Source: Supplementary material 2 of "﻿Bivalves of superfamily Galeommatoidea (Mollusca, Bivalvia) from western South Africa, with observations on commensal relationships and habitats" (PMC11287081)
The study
The authors describe four species of very small marine bivalves from the Western Cape, South Africa, using shells, photographs and films of live animals, and DNA sequences.

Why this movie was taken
It records living Brachiomya ducentiunus, a bivalve with a shell up to about 2.7 mm long, on its host, the burrowing heart urchin Spatagobrissus mirabilis, collected by freediving at about 3 m depth at Miller's Point, False Bay. It is a single close-up colour view of untreated animals, with no stain or marker; colours are natural. The pinkish-brown rods are urchin spines and the pale, rounded bodies between them are the bivalves. Soft parts that may show outside the shell are the mantle and the foot. Live animals were imaged with an Olympus Tough camera in microscope mode or a digital SLR with macro lens; which was used here, and which side of the urchin is seen, is not stated. No clock, frame interval or scale bar is given.

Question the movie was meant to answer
What do the living bivalves do among the host's spines, and what form do their soft parts take outside the shell?

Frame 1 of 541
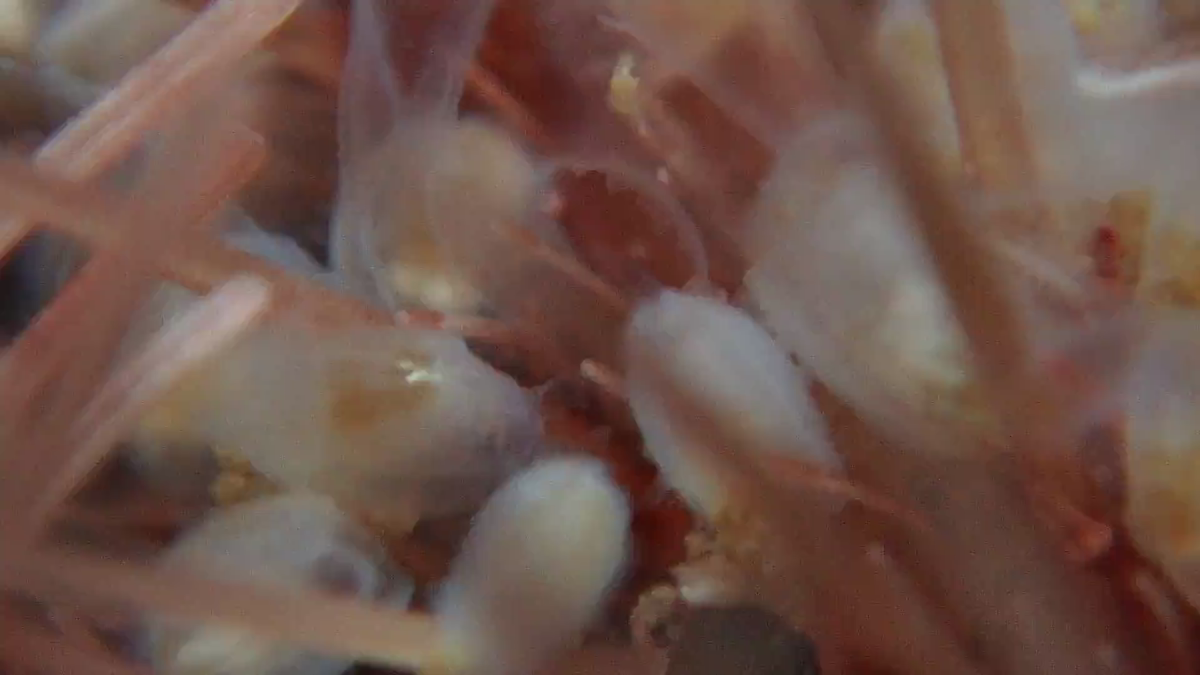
Tiny *Brachiomya ducentiunus* bivalves are living as a crowded group in the spine canopy of the heart urchin *Spatagobrissus mirabilis*, with at least half a dozen pale bodies wedged between the spines just above the red-brown body wall. The urchin uses its movable spines to burrow, and in heart urchins generally, ciliated spines and tube feet help move water and particles over the body. A small suspension feeder lodged here would probably gain shelter, oxygenated water and food, while having to hold on as the spines move. In related galeommatoids the foot crawls and can lay down byssus threads, and the mantle may extend beyond or over the shell, where it can sense the surroundings and channel water to the gills.

The film asks which of these behaviours the living animals show. Some bivalves look compact and smooth, while others have softer, translucent outlines, suggesting expanded mantle. Thin, clear sheets and a rounded, thin-edged membrane near the upper animals could be mantle, but urchin tube feet are an alternative. Brownish patches inside some bodies are probably digestive gland seen through translucent shell and tissue. A dark round spot near one animal's edge may be a mantle opening. No foot is identifiable yet, and one frame cannot show crawling or pumping.

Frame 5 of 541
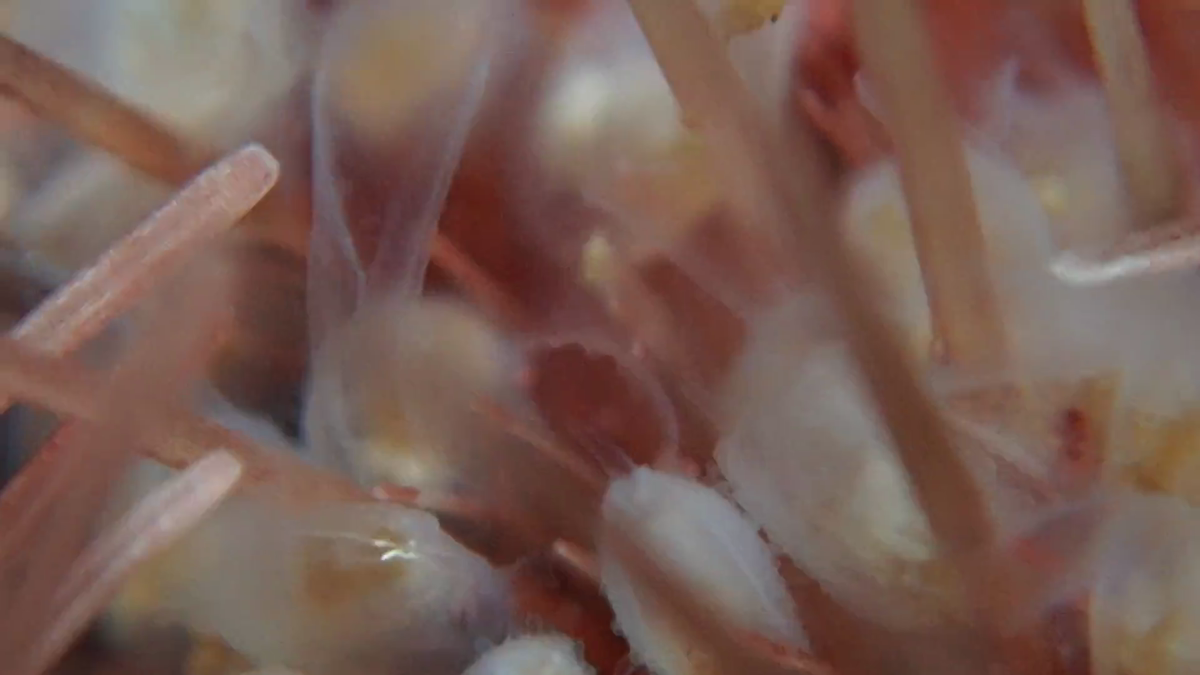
The bivalves stay settled among the host's spines, with no clear crawling, shell closure or mantle withdrawal. Animals, spines and membranes shift together, which is a change of view rather than locomotion, and it brings more pale animals into sight, so the colony is larger than the first view suggested.

The sharper view gives better evidence of exposed soft tissue. The central oval animal and its larger neighbour have finely bumpy, fringed edges, probably a papillate mantle spread over or beyond the shell. In related galeommatoids such papillae are thought to be sensory, so exposed mantle could detect contact with spines or neighbours.

The clear sheet now runs as a long, folded, tapering sleeve between two rounded bodies, and the thin-rimmed membrane beside the central animal keeps its open, scalloped outline. These could be mantle extended into water-guiding funnels, but their attachments are hidden and urchin tube feet remain possible. Neither visibly contracts, and no foot or water flow can be identified.

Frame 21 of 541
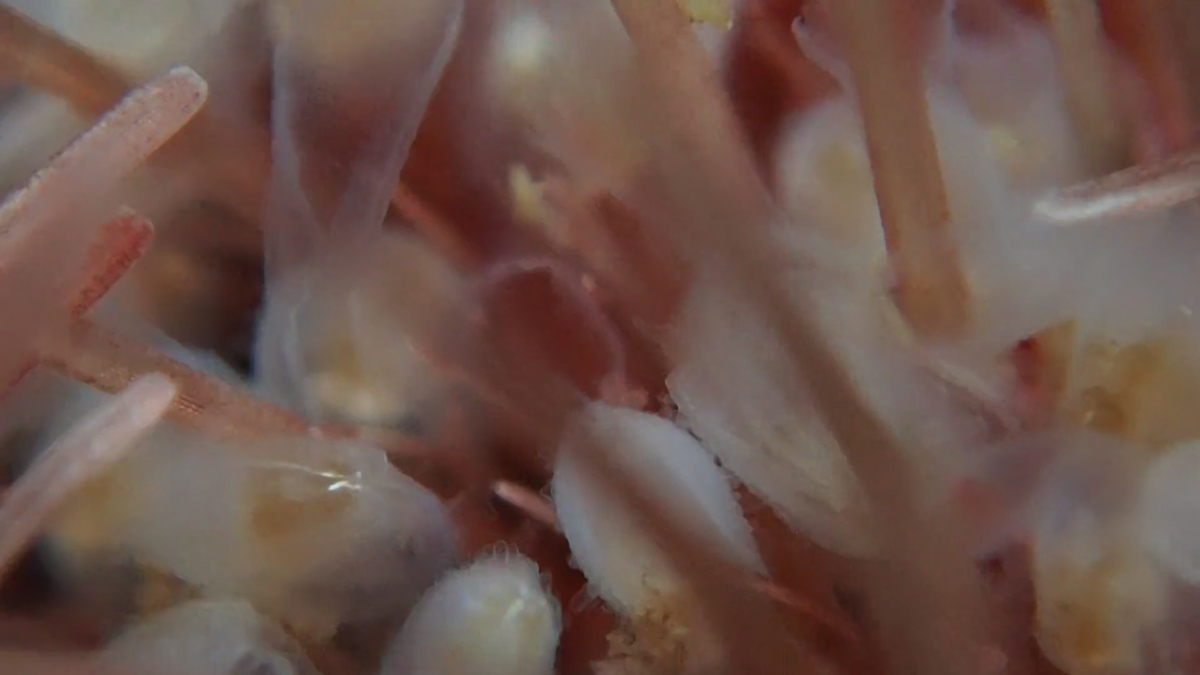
The bivalves remain settled with their soft tissue exposed. None visibly crawls, gapes or closes, and the group's shared displacement is again a change of view. This brings the small animal beside the central one into clearer sight, and short, translucent, finger-like projections stand out around its rounded end. The central animal carries a similar fringe along both sides. This strengthens the reading of a papillate mantle extended past or over the shell edge, and papillae that stay out suggest undisturbed animals, probably sensing touch or water-borne cues.

A granular, yellow-brown clump lies against the central animal's lower end. It is probably trapped sediment or faecal material, which would fit a host that burrows, but its origin is not shown.

A short, red-speckled host spine emerges from behind a nearer one; changing viewing angle could explain this as well as spine movement. The clear sleeve stays extended without visible pulsing, and the neighbouring membrane's rim looks smoother, though softer focus there prevents calling this a contraction.

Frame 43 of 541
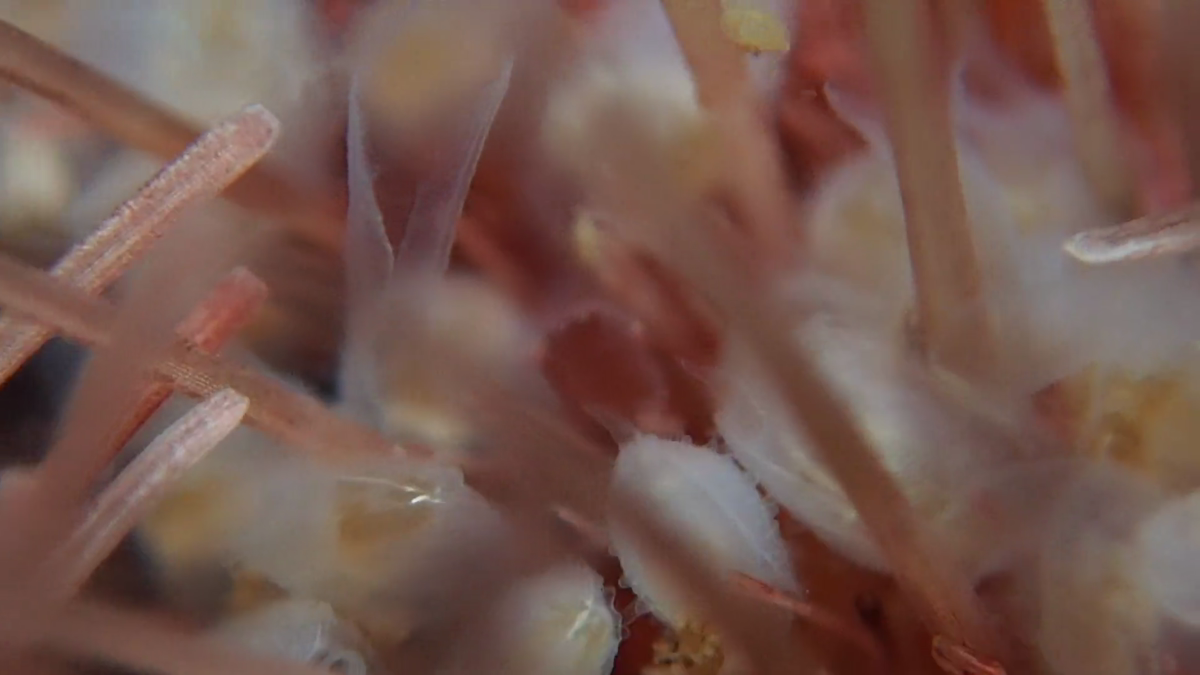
The bivalves are still settled, with their soft tissue extended and no sign of crawling, shell closure or a foot. Near and far structures shift by different amounts, which fits a changing viewpoint, so the spines need not have moved.

The clear sleeve now shows two crisp free edges that converge in a narrow V toward the lower rounded body, so it is a thin, folded membrane that flares toward the upper body. This would suit an extended mantle funnel guiding water to the gills, but its attachment is still hidden. The membrane beside the central animal again has a scalloped rim, so its smoother look earlier was probably focus rather than contraction. The central animal and its small neighbour keep their frilled borders, so the papillae remain out.

The red-speckled "short" spine noted before is probably the tip of a longer one, as its shaft seems to continue behind a crossing spine.

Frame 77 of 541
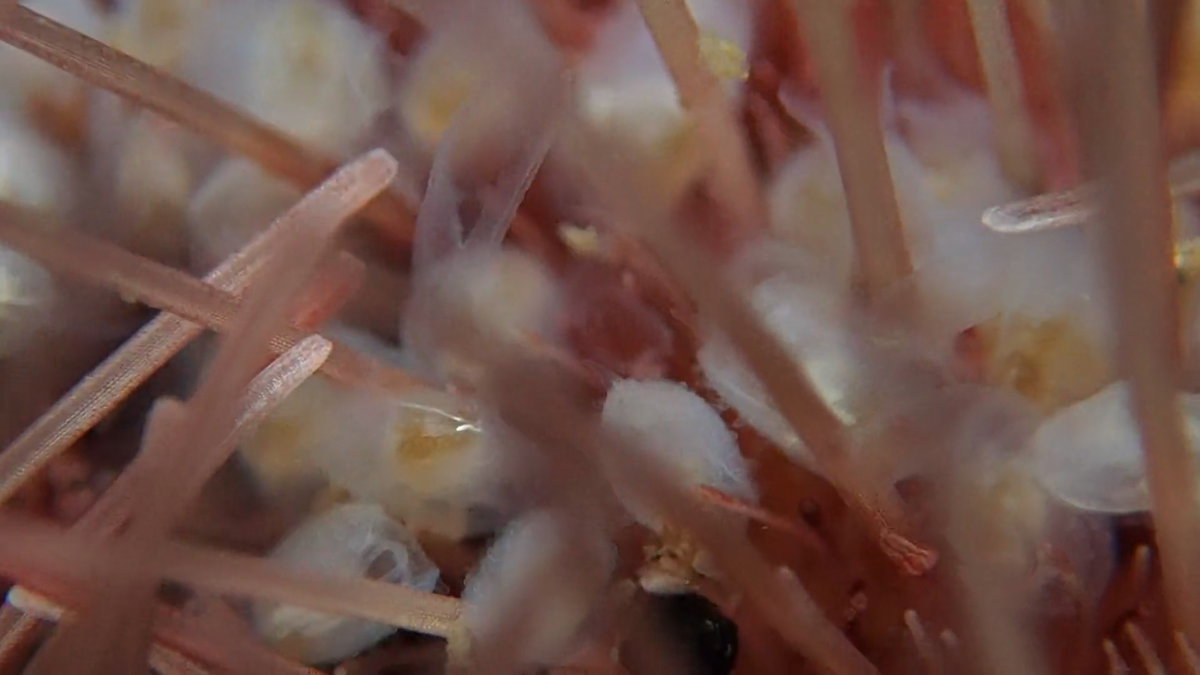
The bivalves stay in place with soft tissue exposed; none visibly crawls, shuts or puts out a foot. The viewpoint keeps changing, so crossing spines slide past one another without clear evidence that the host moved them. More pale bodies appear deep between the spines, supporting a dense colony.

As the view turns, the clear sleeve shifts relative to the amber-centred upper body but remains aligned with the lower one, where its membrane continues down one side. It therefore probably belongs to the lower animal, as a mantle extension flaring away from it, rather than bridging two bivalves. That would suit an inhalant funnel, although no flow is visible.

Another bivalve, below the amber-marked pair, now shows translucent folds around a small opening, possibly a mantle aperture. The central animal still carries short, bead-like papillae along its edge, and its larger neighbour has a row of them too, so the mantle margins stay out in both. Nearby, a thin reddish stalk with a flared tip is probably a host tube foot or pedicellaria.

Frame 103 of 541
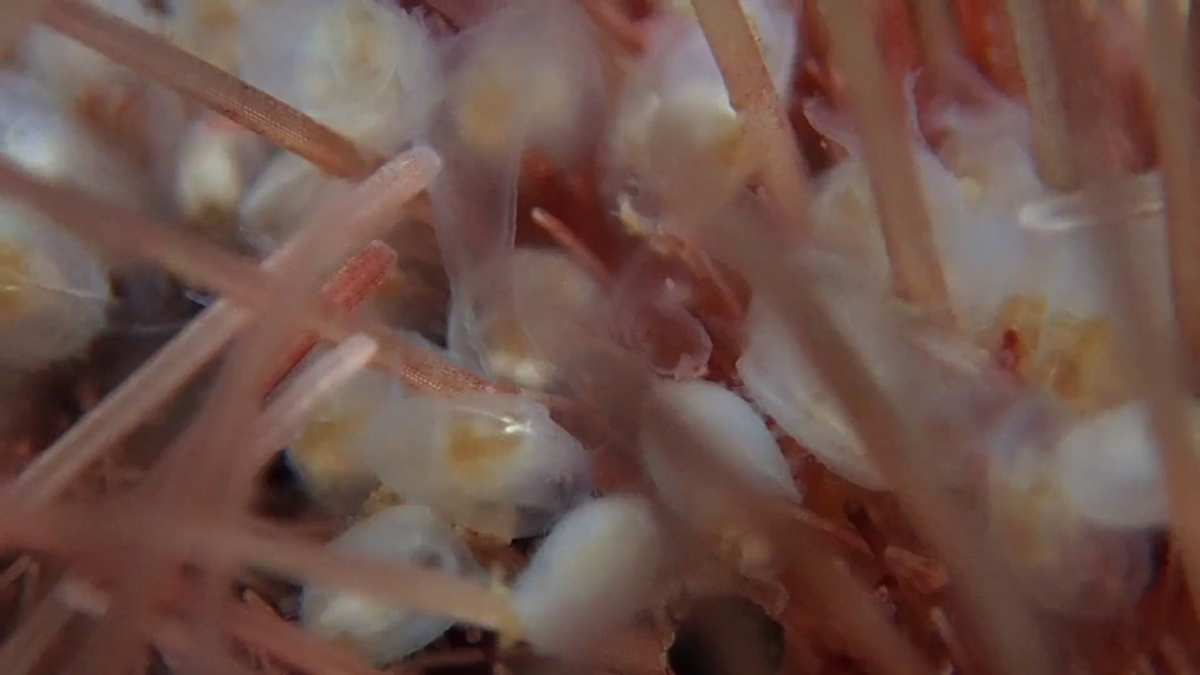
The bivalves hold their positions, and none visibly crawls, gapes or closes. The focus moves deeper while the view shifts, so newly visible structures come from depth rather than movement. The red-speckled spine now shows its shaft on both sides of the crossing one, confirming that it is a long spine.

The clear sleeve still flares upward, and its membrane continues around the lower animal's side, which strengthens the case for a mantle funnel belonging to that bivalve. The membrane beside the central animal regains a crisp, curled rim, with the host's red surface showing through. It is very thin and still extended, but its owner remains uncertain.

The central animal and its small neighbour now look smooth-edged. Fine papillae could be lost to focus, so this is not evidence of retraction. A faint strand beside the far-left amber-centred bivalve could be byssus anchoring it against spine movement, but mucus would look similar. No foot is identifiable.

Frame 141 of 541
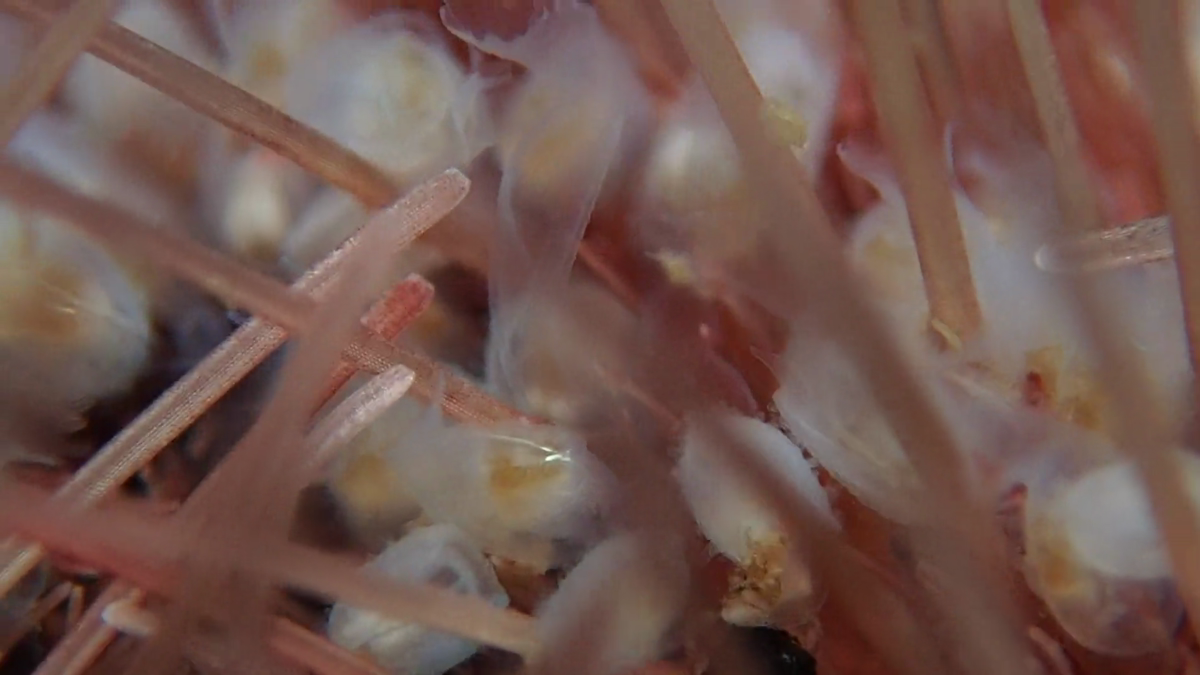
The bivalves remain lodged among the spines with soft tissue out, and none visibly crawls, closes or puts out a foot. The view shifts and focus rises onto nearer spines, so fading membranes and smooth edges are not evidence of retraction.

The granular clump at the central animal's lower end is revealed again, so it has probably stayed lodged there, which fits sediment or faeces bound by mucus rather than loose drifting debris.

The animal with the suspected opening now shows crisper, curled folds around it, strengthening the case for a mantle aperture, though no pumping is visible. At the lower right, a thin, rounded, transparent margin surrounds one bivalve's white and amber parts. It could be mantle swollen beyond the shell, or clear shell over opaque organs.

The clear sleeve now looks continuous with the amber-centred upper body, and a curled membrane rises beyond that body, so my assignment of the sleeve to the lower animal was too confident.

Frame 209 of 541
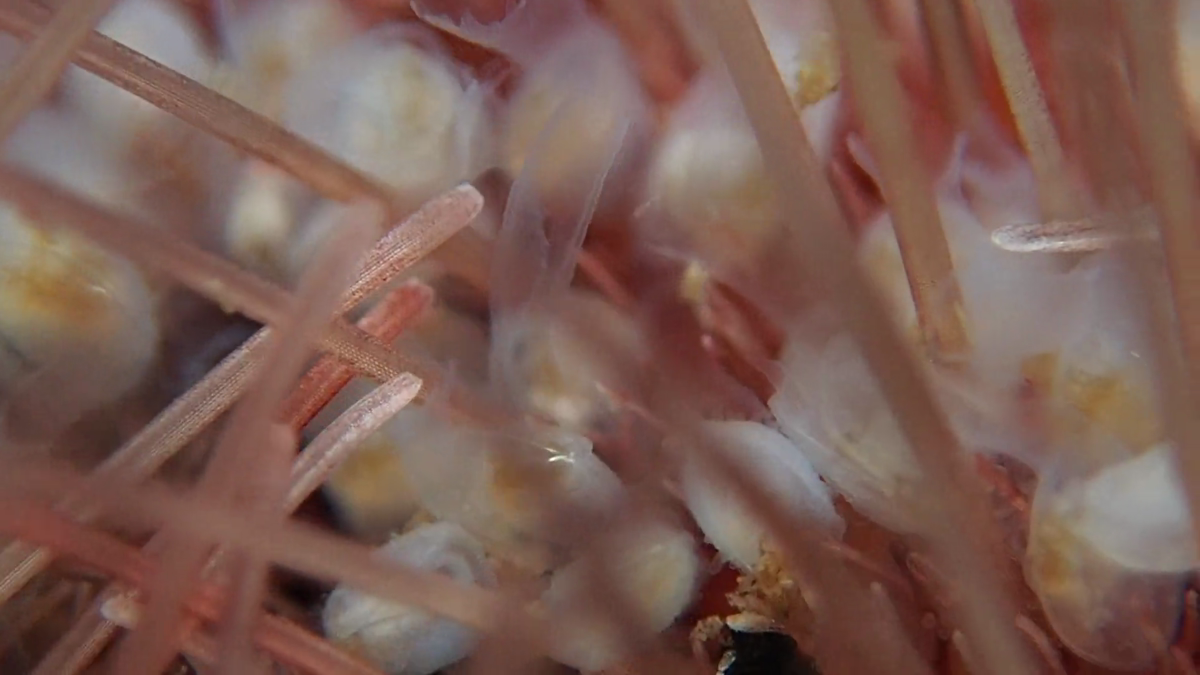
The bivalves keep their places with soft tissue still extended; none visibly crawls, shuts or shows a foot. Nearby spines separate and overlap again as the viewpoint rocks back and forth, so there is still no clear sign of the urchin moving them.

The changing angle helps with the clear sleeve. Its free edge now crosses in front of the amber-centred upper body, while its narrow end stays with the lower bivalve. The continuity with the upper body that I noted last time was therefore probably overlap, and a mantle funnel belonging to the lower animal is again the better reading, though its attachment remains hidden.

Deep beside the far-left bivalve, a translucent ring around a dark centre comes into view and later blurs. It could be an open mantle aperture or the end of a host tube foot; it shows no clear closure. The central animal's bumpy margin is visible again, so its papillae had probably stayed out, and the granular clump remains beside it.

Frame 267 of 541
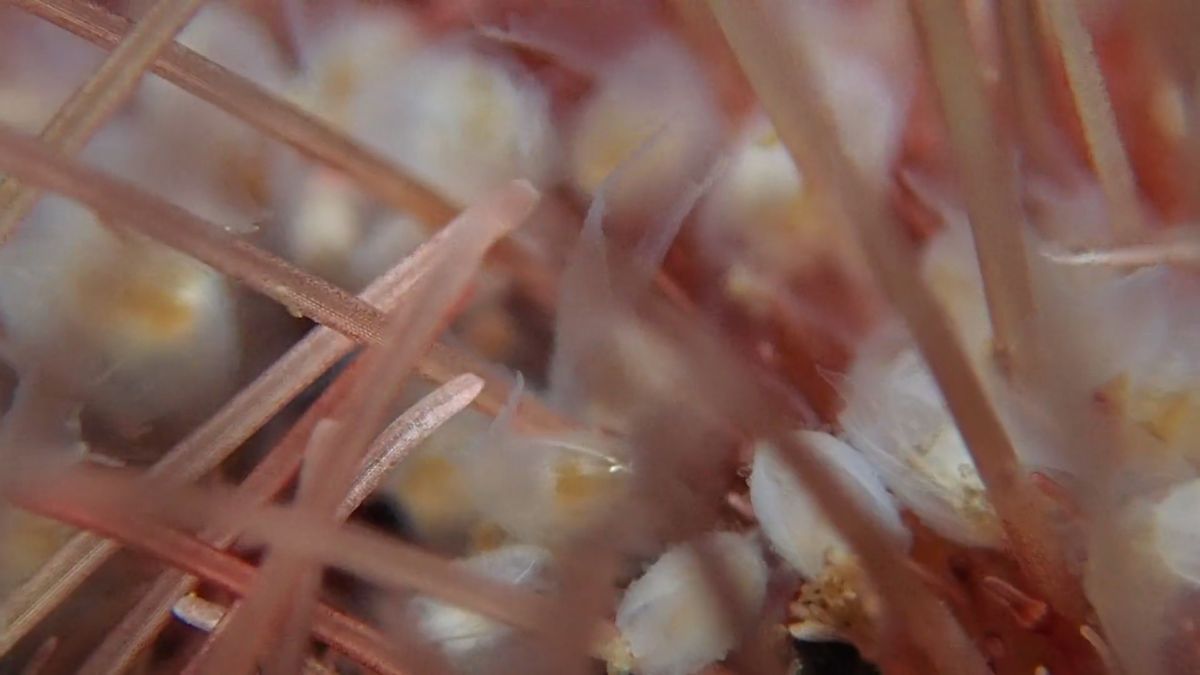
The bivalves stay lodged with soft tissue extended; none visibly crawls, closes or shows a foot. Spines cross and uncover one another as the viewpoint swings, which still does not require the urchin to move them.

The clear sleeve now stands as two tapering flaps with an open gap between them. They slide off the amber-centred upper body while staying above the lower animal, which further supports that animal's mantle as their source. Two free flaps suggest an incompletely fused funnel or gutter, a shape that could still lead water toward the gills. The wider gap could be slow spreading, but the change in angle explains it equally well.

The small animal beside the central one regained its short, finger-like fringe when focus returned, and its larger neighbour bears fine pointed projections, so papillae are shared by several individuals. A slender, curled translucent process near the short spine's tip is probably a mantle tentacle, although a host tube foot remains possible.

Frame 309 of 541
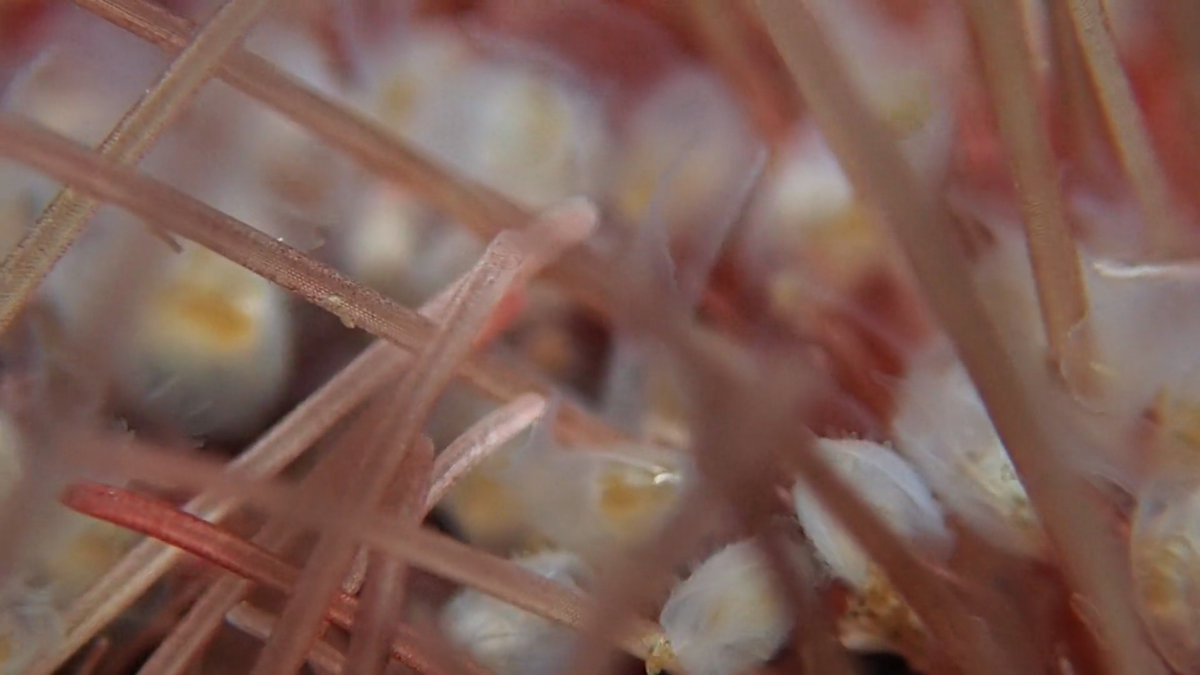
The bivalves stay lodged with soft tissue extended, and none visibly crawls, closes or shows a foot. A blunt host spine slides out from behind a nearer one and is later partly covered again, while other spine tips separate and re-cross. This fits the viewpoint swinging back and forth, so active spine movement is still unproven.

The two flaps of the clear sleeve close up in front of the upper amber-centred body, then a free edge stands apart again. Its gap therefore follows viewing angle, which weakens the idea that the funnel was slowly spreading. The slender process near the short spine's tip stays out throughout. Its base merges with the translucent tissue of the amber-marked bivalve, which favours a mantle tentacle over a host tube foot. Its hooked tip looks straighter by mid-interval, either from bending or from the changing view. In the heart-urchin commensal *Waldo arthuri*, long mantle tentacles extend well past the shell and may serve as levers between host spines (PMC3713335).

The central animal and its small neighbour now carry fine, hair-like projections along their outer edges, so their papillae are slender and remain out, probably as touch or chemical sensors. Short pale streaks across the far-left animal may be similar papillae seen face-on. At the far right, a bright-rimmed clear sheet spreads beside a spine, probably more expanded mantle.

